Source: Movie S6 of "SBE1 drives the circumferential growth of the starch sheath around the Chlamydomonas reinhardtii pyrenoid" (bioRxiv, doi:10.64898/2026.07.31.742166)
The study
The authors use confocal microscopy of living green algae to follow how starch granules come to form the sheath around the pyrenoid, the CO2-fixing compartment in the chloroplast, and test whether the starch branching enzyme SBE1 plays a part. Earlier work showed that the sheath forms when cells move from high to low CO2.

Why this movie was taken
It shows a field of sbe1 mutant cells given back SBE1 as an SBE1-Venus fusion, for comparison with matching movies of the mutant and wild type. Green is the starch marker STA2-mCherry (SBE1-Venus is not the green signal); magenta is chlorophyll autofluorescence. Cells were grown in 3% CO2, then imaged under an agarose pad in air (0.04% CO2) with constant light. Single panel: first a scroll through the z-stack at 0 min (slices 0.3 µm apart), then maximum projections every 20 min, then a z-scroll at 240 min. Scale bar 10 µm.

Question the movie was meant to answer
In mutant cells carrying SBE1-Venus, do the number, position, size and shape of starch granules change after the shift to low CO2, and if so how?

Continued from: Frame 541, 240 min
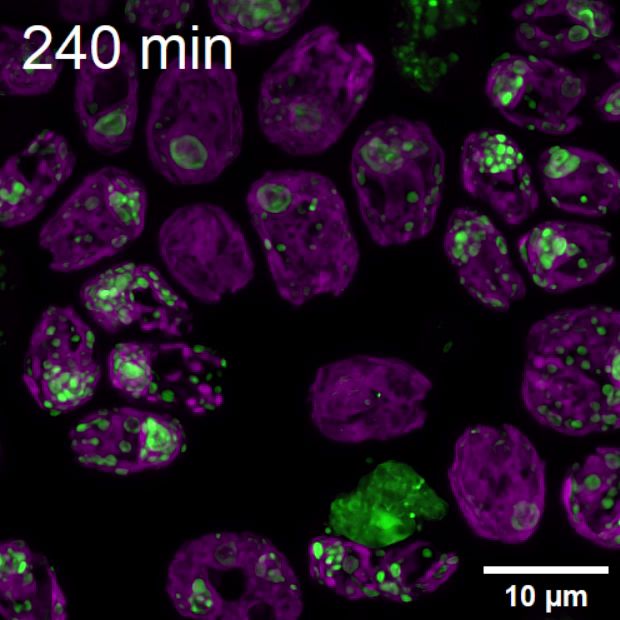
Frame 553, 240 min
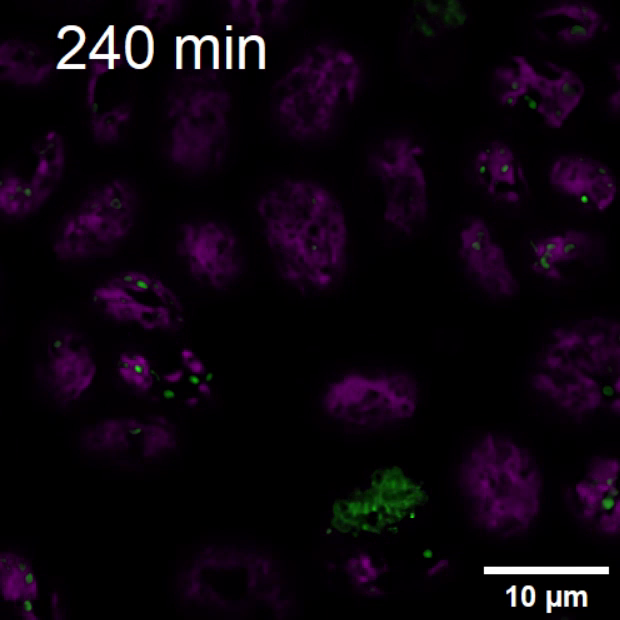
The cells are still in their 240 min, low-CO2 state. The near-loss of STA2-mCherry is not starch breakdown, because the view has changed from all depths combined to one optical slice near one face of the chloroplasts.

In the large central cell and the starch-poor cell beside the dying one, chlorophyll covers the place where the shell lies in projection, with no starch rim at this depth. Chloroplast therefore overlies those shells, as expected for pyrenoids buried in the stroma, although deeper slices must still show a rim around an empty core.

Separate rounded granules remain between the thylakoids of the starch-rich groups, so four hours in air-level CO2 has not cleared all stromal starch. One cell in the right-hand group has several short, curved pieces over its base, perhaps the edges of plates or just flattened granules.

The dying cell's signal forms a lacy mesh around dark voids, with almost no chlorophyll, fitting residue in collapsed membranes and cytoplasm rather than starch.

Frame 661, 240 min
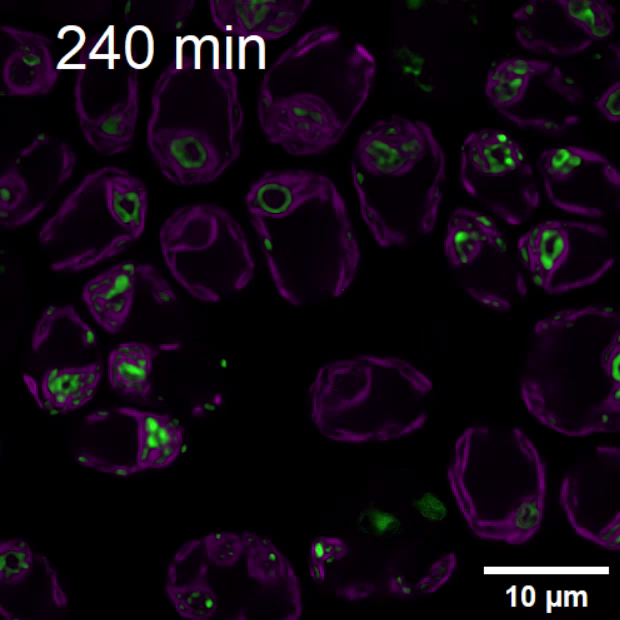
The cells are still in their 240 min, low-CO2 state; the focus has moved to mid-depth, and the shells pass the test set earlier. In the large central cell, STA2-mCherry forms a closed rim about 2.5 µm across around an empty core, where a shallower slice held signal inside the outline. That fits a hollow starch sheath covering a pyrenoid in three dimensions. The pale cell and its neighbour also have thick, angular rims set in the chlorophyll-rich base, probably joined plates. The starch-poor cell beside the dying one has a thinner rim.

Starch-rich groups are responding too: one left-hand cell showed a thick closed ring on the way down, one right-hand cell has a thick oval shell, and others hold lumps and granules around small dark centres. These probably combine sheath plates with older starch.

Two cells with almost no STA2-mCherry enclose a round, chlorophyll-poor space in the base, probably a pyrenoid. In the one closest to the dying cell, slices just above this plane show faint, branching lines of STA2-mCherry over that space. These look like the edges of thin plates, so this cell probably has a sheath that is barely marked.

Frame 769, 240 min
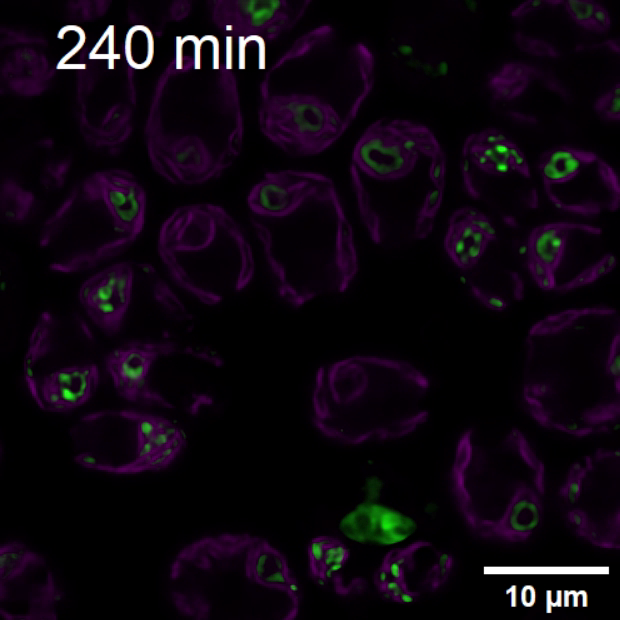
The cells are still in their 240 min, low-CO2 state. The focus ran to the far side of the chloroplasts and returned to a different mid-depth, so the starch that vanished and came back was neither broken down nor made.

Because pyrenoids lie at different heights, this plane cuts open another set of sheaths. The large oval cell next to the central one, which showed patchy basal starch before, now has a thick oval STA2-mCherry shell about 3 µm long around an empty core. The starch-poor cell beside the dying one has a clean ring. In the central and pale cells, signal now fills much of the outline, as expected near the cap of a hollow shell.

Sheaths are also common in the starch-rich groups: three right-hand small cells show closed or nearly closed, thick rims in this plane or just above it, and one left-hand cell has a lumpy ring around a dark core. The fourth right-hand cell keeps a circle of separate granules. The two cells with almost no STA2-mCherry enclose a closed, round basal space without visible marker at this depth, strengthening the reading of a pyrenoid.

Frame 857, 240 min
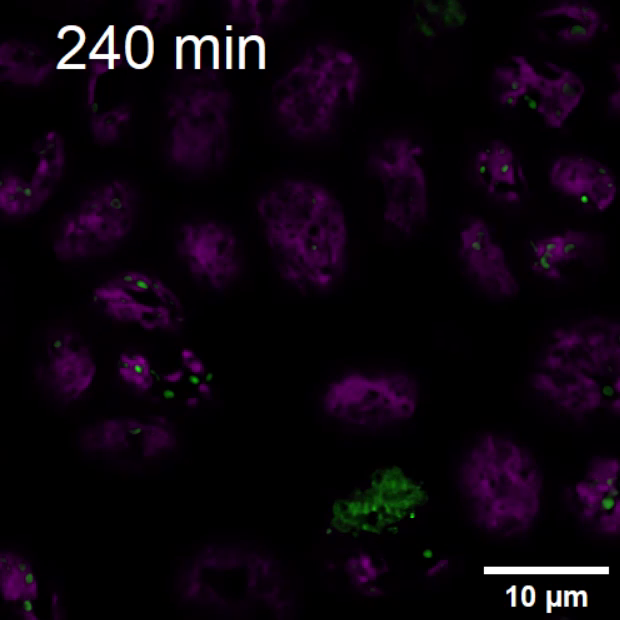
The cells are still in their 240 min, low-CO2 state; the focus has risen through mid-depth to the near face, so the sheaths have left the plane rather than dissolved. On the way, the central and pale cells again showed closed STA2-mCherry rims around empty cores, as did one left-hand small cell whose base looked like a lump at other depths. Beside the dying cell, the clean ring became a faint patch near its top, as a hollow shell should. The nearly unlabelled cell close by again showed faint branching lines over its round basal space. They fit seams between thin plates, so its sheath is probably marked very weakly rather than absent.

What remains in the outer chloroplast is sparse, rounded granules, some small and rimmed, so stromal starch persists and a rim alone does not identify a sheath.

Overall, these SBE1-Venus cells probably add hollow, plate-built sheaths while retaining some stromal granules. Whether SBE1 is required needs the mutant movie.

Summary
The Chlamydomonas chloroplast stores glucan as starch and can lay it around the pyrenoid, its Rubisco condensate, probably helping to limit CO2 leakage. At 0 min, after growth in 3% CO2, STA2-mCherry marked mostly separate granules, often crowded in the chloroplast base, and starch load varied greatly between cells. A few starch-rich bases already had granules partly or almost wholly ringing a small dark core. In air-level CO2, little changed in the first hour. By 80-100 min, arcs and linked granules appeared in the bases of several starch-poor cells, and by 120-140 min these were closed, thin outlines about 2 µm across. They brightened and thickened until 240 min, when mid-depth slices showed closed rims around empty cores, as expected for hollow sheaths. Many starch-rich bases then also held thick or lumpy rims. Stromal granules declined in some cells and persisted in others. One cell probably died, its diffuse signal hiding its starch.

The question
Largely answered. Position and shape change: starch goes from mainly separate, rounded granules to include hollow, often angular shells, usually one per cell, in the chloroplast base. The shells reach about 2-3 µm across, larger than most granules. The number of stromal granules falls unevenly: one large cell went from about 35 to 19 detectable granules and lost roughly half its STA2-mCherry signal, while a cell at the field edge kept most of its granules. Marker bleaching and changes in tilt could contribute. Without a Rubisco marker, the pyrenoids are inferred. In the matching movies at 240 min, mutant cells mostly place bulky, rounded granules around a dark core without joining them into a thin shell, whereas wild-type cells form smooth closed shells and lose much of their stromal starch. The smooth shells here therefore fit rescue by SBE1-Venus. Other work also finds STA2 in a well-defined ring around the wild-type pyrenoid 3 h after the shift [PMC13167743].

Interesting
1. Starch-poor cells formed clean shells, while several starch-rich bases stayed lumpy, and some resemble the granule rings of the mutant. Old granules may compete for glucan or obstruct plates, or low SBE1-Venus may give incomplete rescue. The contrast is fairly clear, its cause is not. Measuring Venus, initial starch and shell continuity in each cell, with a Rubisco marker, would separate these.

2. Dim, rimmed bodies of about 1.5 µm lie away from the base. One in an upper-right cell keeps its place and size from 0 to 240 min, though it dims, while shells grow elsewhere. They could be stable granules coated with STA2, or vacuoles. I am fairly sure they persist and unsure what they are. Electron microscopy of the same cells, or vacuole and starch dyes, could tell.

3. Two cells had almost no STA2-mCherry, yet a closed, round, chlorophyll-poor basal space at 240 min. In one, faint branching lines lay over that space, like seams between thin plates. These cells probably express little marker rather than lack a sheath. This is well supported for the first and tentative for the second; iodine staining or electron microscopy could test it.

